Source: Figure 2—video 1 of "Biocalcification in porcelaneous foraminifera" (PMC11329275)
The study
The authors examine how miliolid foraminifera, single-celled marine organisms with opaque, milky-white calcite shells, build the wall of a new chamber. They image living Pseudolachlanella eburnea with fluorescent dyes and autofluorescence on a confocal/multiphoton microscope, and examine fixed, broken specimens by electron microscopy with elemental analysis.

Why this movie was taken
It is one of the live dye experiments; separate movies use a membrane dye and a pH-sensitive dye. A living P. eburnea, from individuals selected because they were forming a chamber, was incubated for 24 h with Calcein, a water-soluble dye that cannot cross membranes and so serves as a tracer of the surrounding seawater. There is one panel: Calcein fluorescence is shown in blue (excitation 488 nm, emission about 505–555 nm). The caption gives 107 overlaid images over 428 s, about 4 s per image; no clock is printed, and how the file's larger number of frames maps onto these images is not stated. Scale bar 10 µm.

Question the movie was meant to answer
Is Calcein signal found inside the living cell, and if so, where is it, what form does it take, and does it change position over time?

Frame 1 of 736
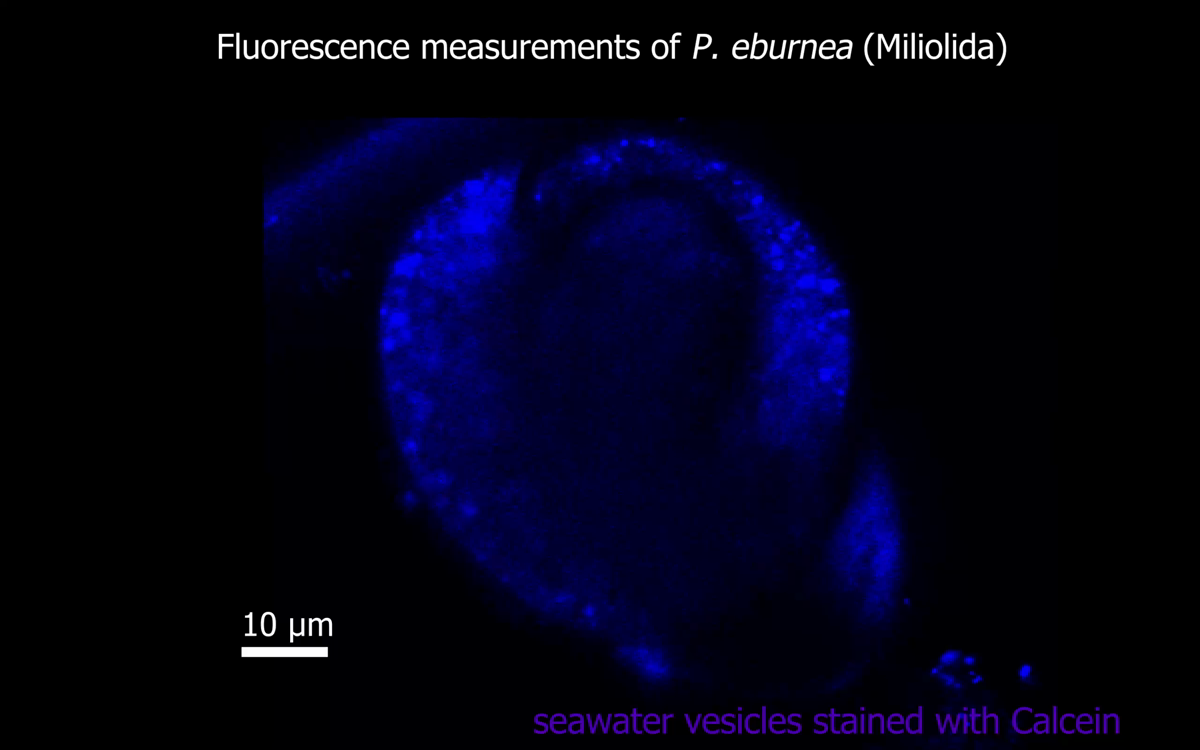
Pseudolachlanella eburnea is a single cell living inside a coiled, multi-chambered calcite shell, and it grows by extending cytoplasm beyond the existing chambers and building a new wall around it. Foraminifera are known to take in seawater by endocytosis, and in miliolids vesicles are thought to supply ions for calcite needles, or needles already formed, to the wall; where and when the mineral first forms is what the study asks. Because Calcein cannot cross membranes, dye inside the cell should mark fluid it has engulfed during the 24 h incubation, though Calcein also binds calcium and can label growing mineral.

The cell already holds such a load: many discrete Calcein-bright bodies, mostly about 1–2 µm across, crowd the peripheral cytoplasm, as expected of endocytic vesicles rather than dye leaked evenly through the cytosol. The haze between them is probably smaller or out-of-focus vesicles, perhaps with some autofluorescence. Dark bands separating the labelled regions probably are chamber walls, and the dim interior may hold few vesicles or simply be screened by light-scattering shell. A few bright bodies lie outside the main outline, possibly on pseudopodia. The surrounding water is dark, so the vesicles stand out as retained dye. One frame cannot show whether they move; the series tests that.

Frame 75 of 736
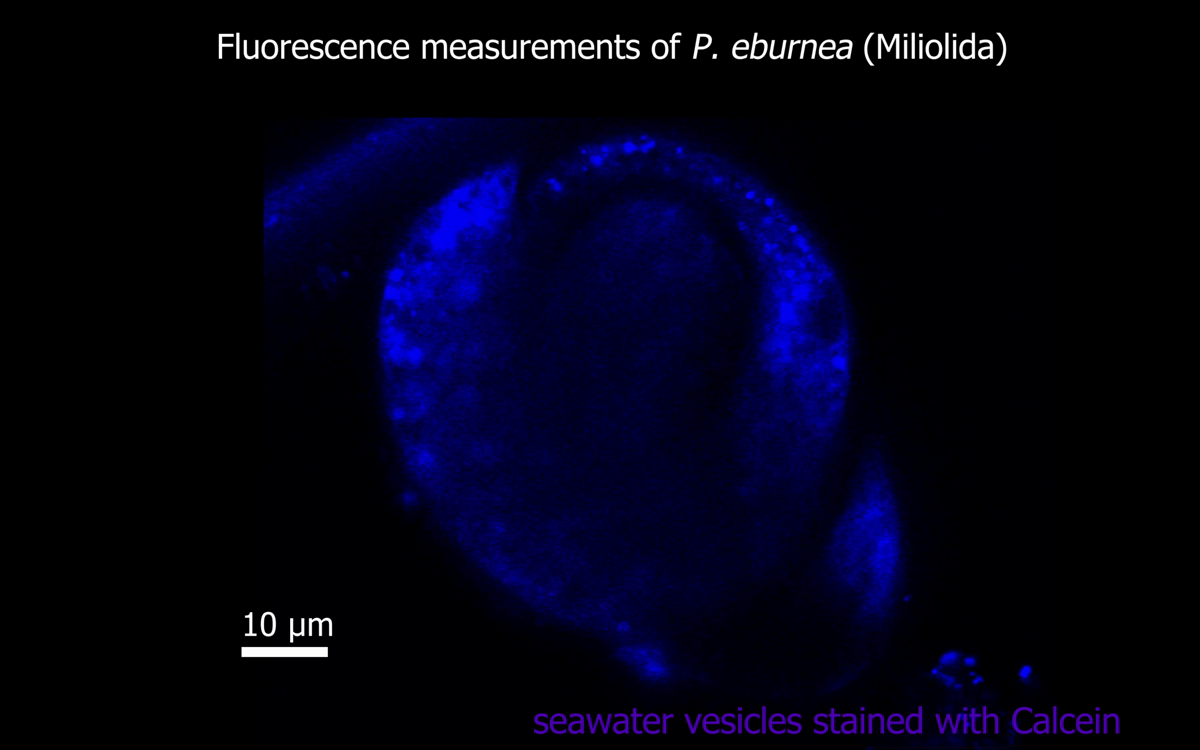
The living cytoplasm is carrying its Calcein-filled vesicles around inside a fixed shell. Bright bodies along the outer arch and both flanks have been redistributed, while the dark wall bands and the cell outline hold still, so this is internal transport, not drift of the specimen. On the left flank a dense mass, present near the chamber's upper end from the start, has shifted about 3 µm toward the outer edge, and a small body farther along that edge creeps about 4 µm away from the upper end. Fewer stand out along the lower margin. On the right flank vesicles lie further inward, leaving a rounded, dye-poor area at the edge, perhaps an unlabelled vacuole or organelle. Neighbouring vesicles do not shift as one block, and some may simply leave the focal plane. Cytoplasm streams inside the outer chambers of another porcelaneous foraminifer [PMC5094710], and foraminiferal pseudopodia depend on microtubules for their motility [PMC4990898], so microtubule-based transport is probable here. Total uptake shows no clear change.

The bodies outside the cell stayed put, which weakens my suggestion that they ride on active pseudopodia; they may be attached, stained material.

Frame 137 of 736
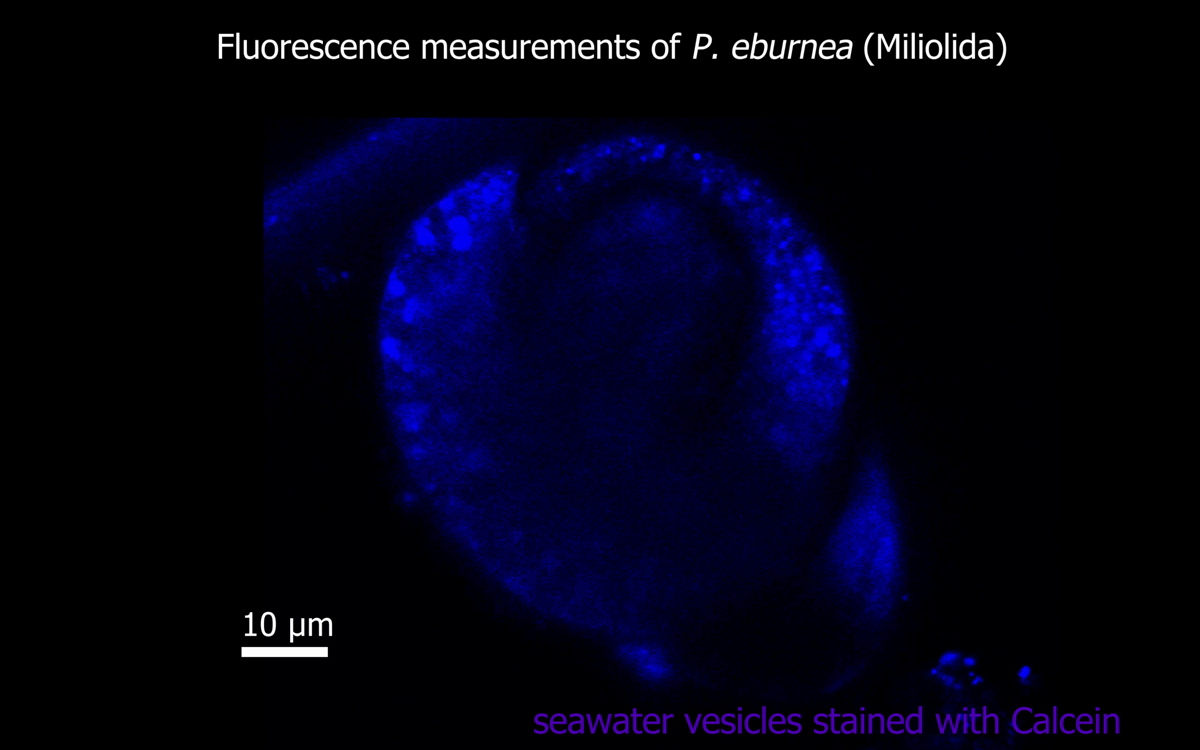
The cytoplasm keeps shuffling its Calcein-loaded vesicles, and different cargo now occupies the same stretches of chamber. On the right flank, vesicles have spread out to the cell edge and filled the place where I noted the rounded, dye-poor area. A dye-poor spot appears step by step farther toward the arch, about 8 µm in all, narrowing from about 5 to under 2 µm. If it is the same object, an unlabelled organelle is being carried along while leaving the focal plane.

On the left flank, the dense mass near the chamber's upper end has loosened into separate rounded bodies, some about 2-3 µm across and larger than the fine vesicles in the arch. They could be large endocytic vacuoles or tight clusters; I see no clear fusion. A small body on the outer edge of the same chamber travels about 7 µm away from the upper end. The arch's bright clumps have given way to more scattered, finer vesicles, but individuals there cannot be followed well enough to show net flow toward either flank.

If playback is even, this took roughly 36 s, a speed plausible for motor-driven streaming. Chamber walls and the external bodies remain still.

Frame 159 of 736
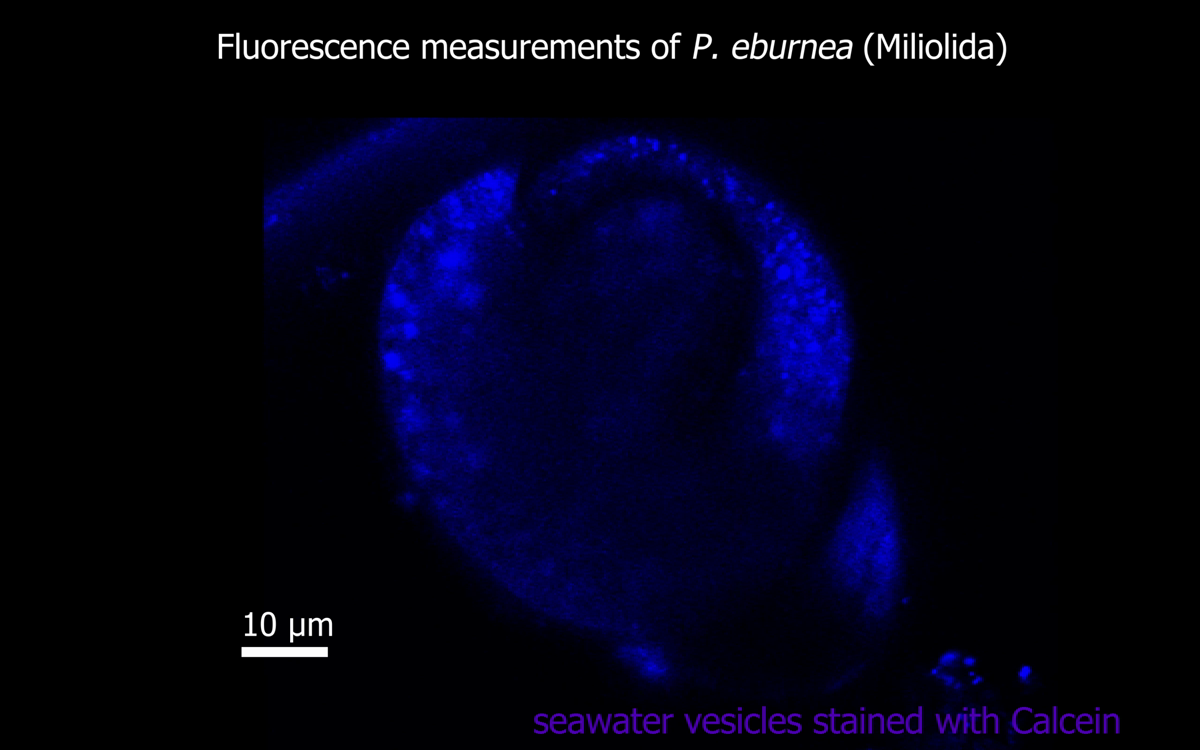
The cytoplasm has exchanged its Calcein-loaded cargo again, and on the left flank the large vesicles have given way to smaller ones. The 2-3 µm bodies near the chamber's upper end are gone; fine vesicles now pack that end, and a blurred bright patch lies just below and inward. The large bodies probably moved deeper and out of focus, since the patch looks like defocused cargo, though breaking into smaller vesicles or release of dye cannot be excluded. Large bodies along the outer edge persist, each 1-2 µm farther from the upper end, so vesicles in one chamber move unequally. On the right flank, sharp vesicles now gather toward the arch while those below have blurred, and the arch's vesicles are rearranged.

All this came in one step, with almost no change before or after. Each recorded image is held for many frames, which explains that better than cytoplasm that stops and starts. The real time between images is uncertain, about 4 s by the caption but nearer 7 s if the images shown are spread over the whole recording, so my speeds could be low by almost twofold. Chamber walls and external bodies stayed fixed.

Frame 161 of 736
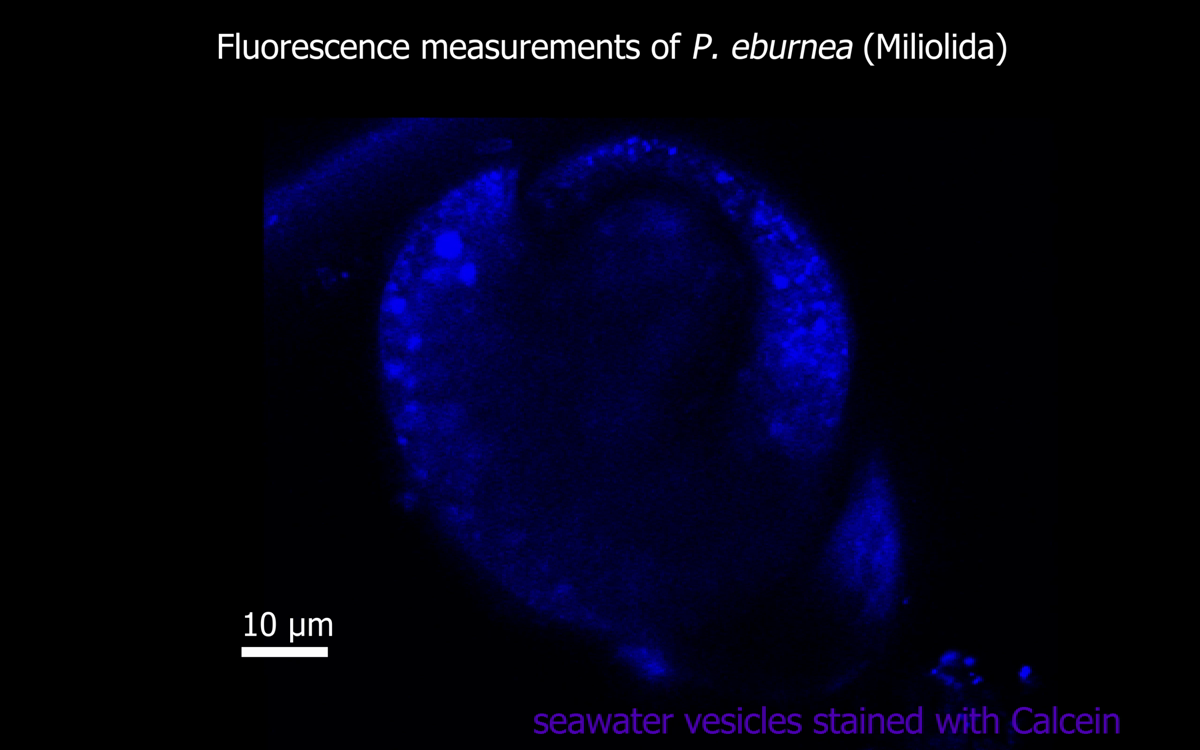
The cytoplasm has brought large Calcein-filled bodies back into view on the left flank. Where a blurred patch with a fainter companion lay, there are now two sharp, rounded bodies, about 3 and 2 µm across. If they are the same objects, they came into focus and moved roughly 2 µm toward the chamber's upper end. This supports my earlier reading that such cargo slips out of focus, and weakens breakup or dye release, though another pair could have arrived. Bodies along the outer edge of the same chamber appear to have shifted about 1 µm the opposite way, as expected of bidirectional transport, probably on microtubules, and not of specimen drift.

Fine vesicles at that chamber's upper end have thinned, while those in the arch and right flank have rearranged. Again the change came as one step, probably a new image; at about 4 s per image, the large pair's speed would be near 0.5 µm/s, a tentative figure.

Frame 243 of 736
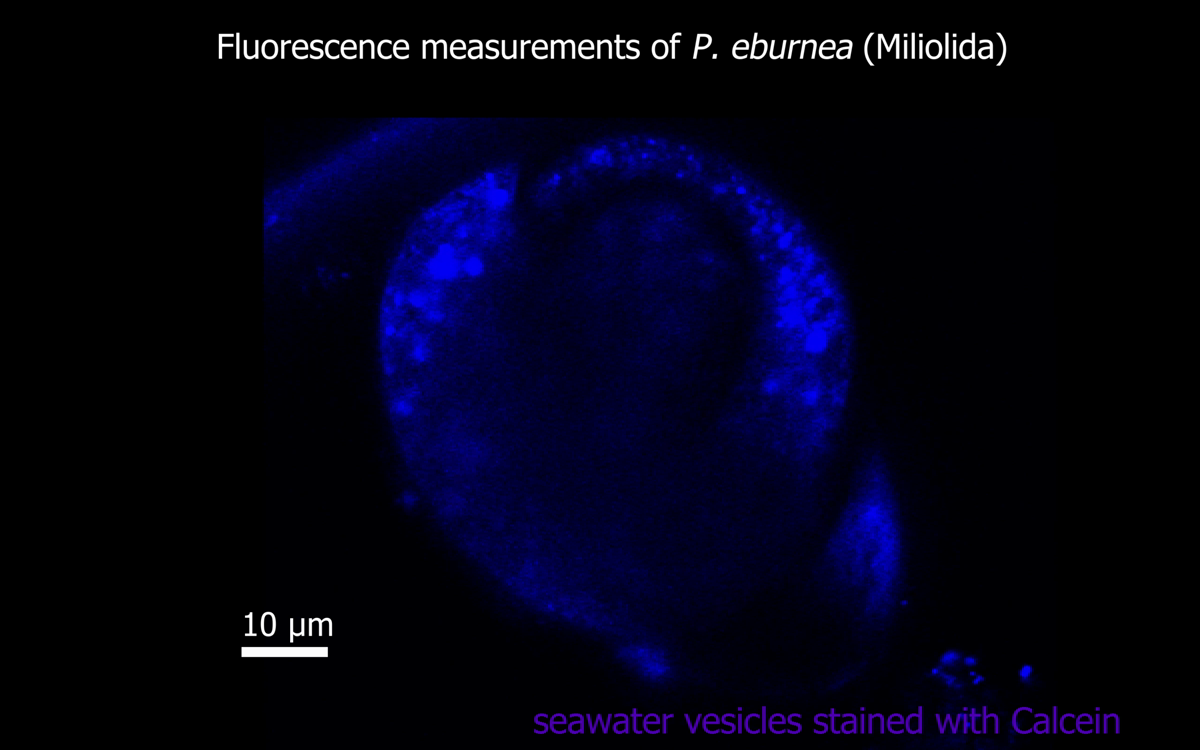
The cytoplasm is now bringing large Calcein-filled bodies into the right flank, where mostly fine vesicles and haze lay before. Bright bodies about 2-3 µm across came into view near the junction with the arch about halfway through the interval. Similar bodies then appeared progressively farther from the arch, ending mid-flank. If they are the same cargo, this is a directed run of roughly 10 µm, probably motor-driven along microtubules; successive bodies passing through focus could look alike.

On the left flank the large pair stays recognisable throughout. Both members first edge toward the upper end, then the larger turns back by about 3 µm and the smaller by 2-3 µm, so the pair gains little net displacement. A body on the outer edge instead advances steadily, about 6 µm away from the upper end. Another bright body now sits at the upper tip, and the arch has new clusters. The walls remain unlabelled and fixed, so I see no cargo delivery to them.

Outside the shell, a spindle-shaped body about 5-6 µm long glides some 4 µm past the left chamber's tip, backs away and is lost. It is probably a gliding diatom or other small alga, and its glow warns that not all signal here need be engulfed dye.

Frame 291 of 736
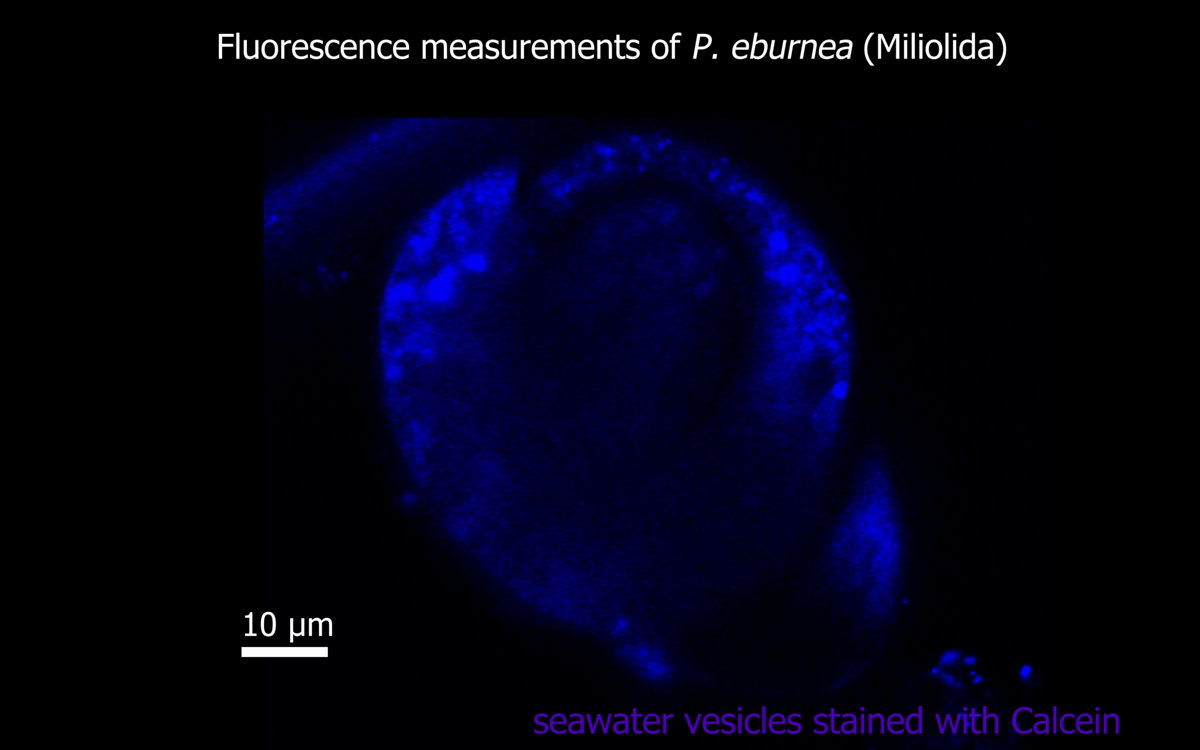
The left-flank cytoplasm is now carrying more of its Calcein-filled bodies in a consistent direction. Along that chamber's outer edge, several successively shift away from its upper end, extending the slow advance seen there before. One about 2-3 µm across appears to travel roughly 5 µm late in the interval, while another farther down covers a similar distance more gradually. At about 4 s per image that is a few tenths of a µm per second, consistent with motor-driven transport or streaming. The larger member of the inner pair slips about 3 µm the same way while its smaller neighbour hardly moves, so cargoes probably couple differently to the cytoskeleton.

On the right flank, large mid-flank bodies have given way to haze and fine vesicles, while two others lie near the arch. A rounded, dye-poor area about 4 µm across has opened at the outer edge with vesicles around it and stays there through several images, again suggesting an unlabelled organelle or vacuole. The walls still show no Calcein deposition.

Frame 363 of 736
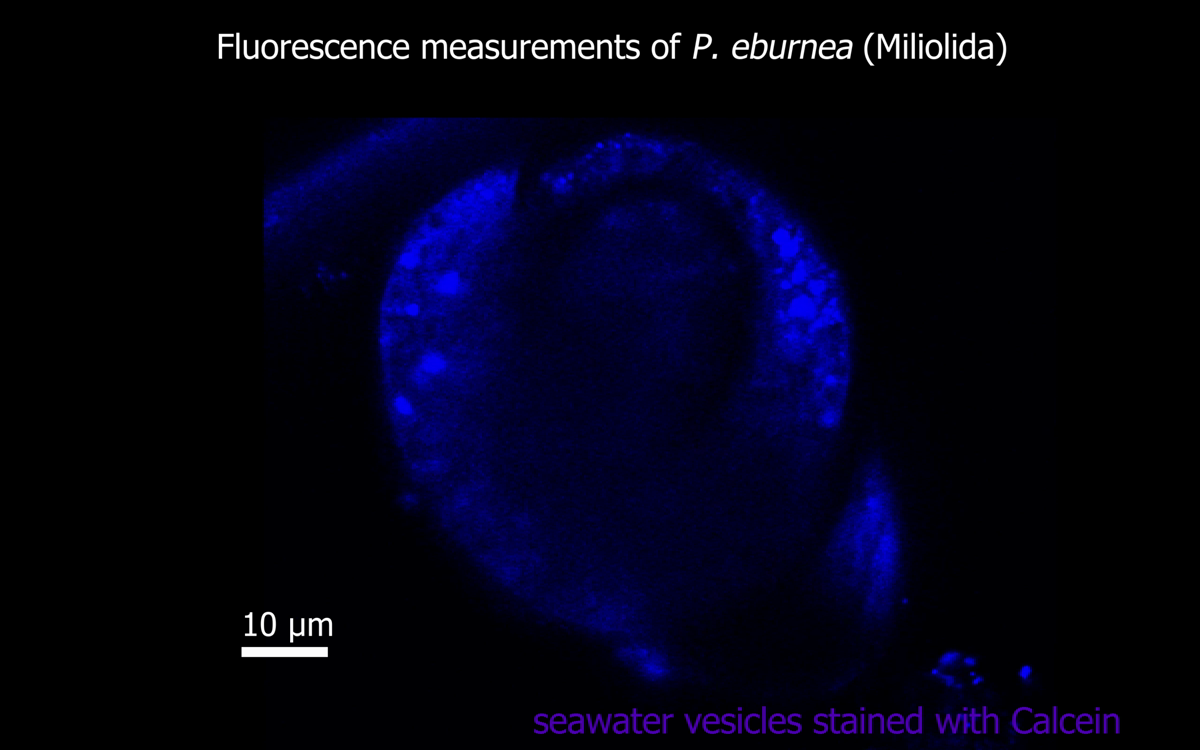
The left-flank cytoplasm continues streaming away from that chamber's upper end, and the inner pair has now joined it. The larger member moves about 9 µm at a nearly steady pace. Its smaller neighbour stays nearly still, then follows for about 3-4 µm late in the interval, so the gap between them widens. Bodies along the outer edge travel the same way. I earlier read the small body's stillness as weaker coupling to the cytoskeleton; it now looks more like a late or slower start. If playback is even, the large body averages roughly 0.2 µm/s, compatible with microtubule motors or bulk streaming. The stretch they leave fills with haze and fine vesicles, so membrane-bound cargo is probably being exchanged, not lost.

On the right flank, large bodies again crowd mid-flank and the dye-poor area is no longer distinct, which fits cargo and unlabelled organelles trading places or moving through focus. The walls still gain no visible Calcein, so this traffic is not shown delivering mineral.

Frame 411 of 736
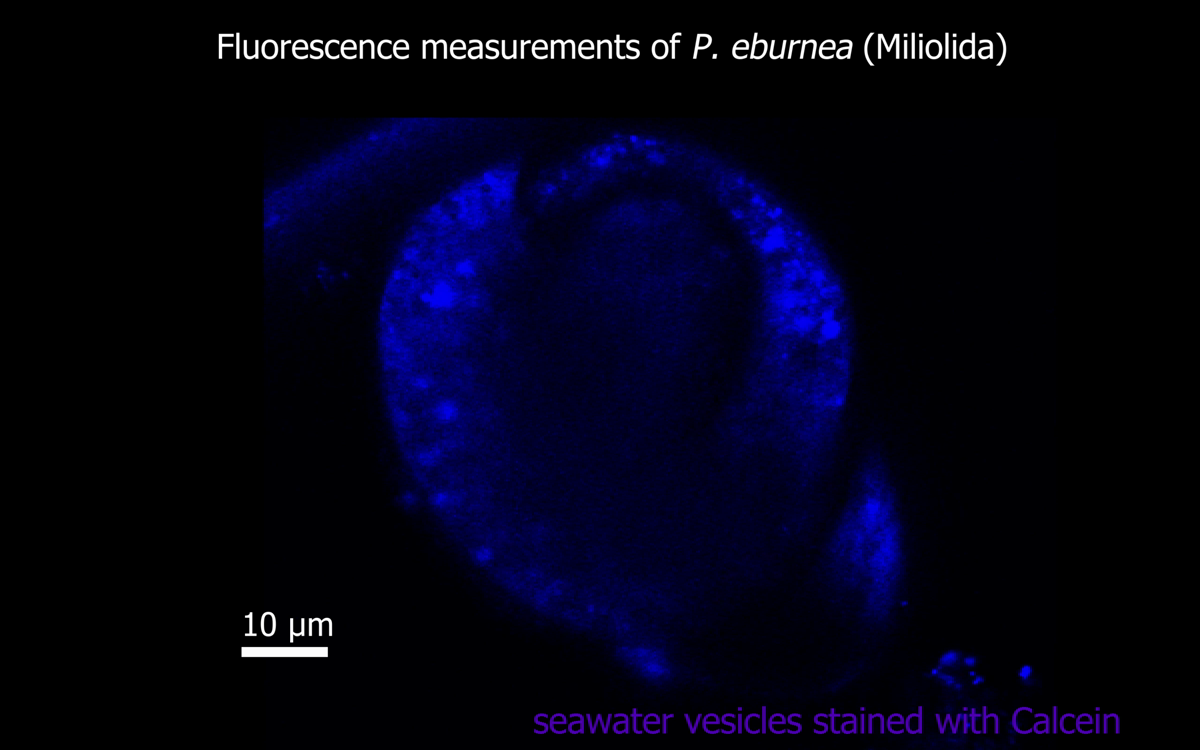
The right-flank cytoplasm now sends a large Calcein-filled body along its outer edge toward the arch. The body comes from that flank's far end and advances about 10 µm in four similar steps, near 0.4 µm/s if playback is even, while the large mid-flank cluster breaks up and others gather near the arch junction.

The left-flank cytoplasm is still streaming away from that chamber's upper end, but its cargoes move at different rates. The larger member of the inner pair advances another 5-6 µm, about 0.2 µm/s, while a body nearer the outer edge keeps a similar pace and then dims, probably leaving focus. The smaller inner body creeps only 1-1.5 µm, so the pair's gap widens to roughly 13 µm. My "late start" reading was too simple: intermittent motor engagement, weaker coupling or local tethering fits better than bulk flow carrying everything equally. Small bodies now lie beside it, perhaps clustering; fusion is not shown.

Discrete bodies now stand out along the chamber's lower margin, plausibly cargo delivered by this stream, though I cannot trace each one. The walls still show no Calcein deposition.

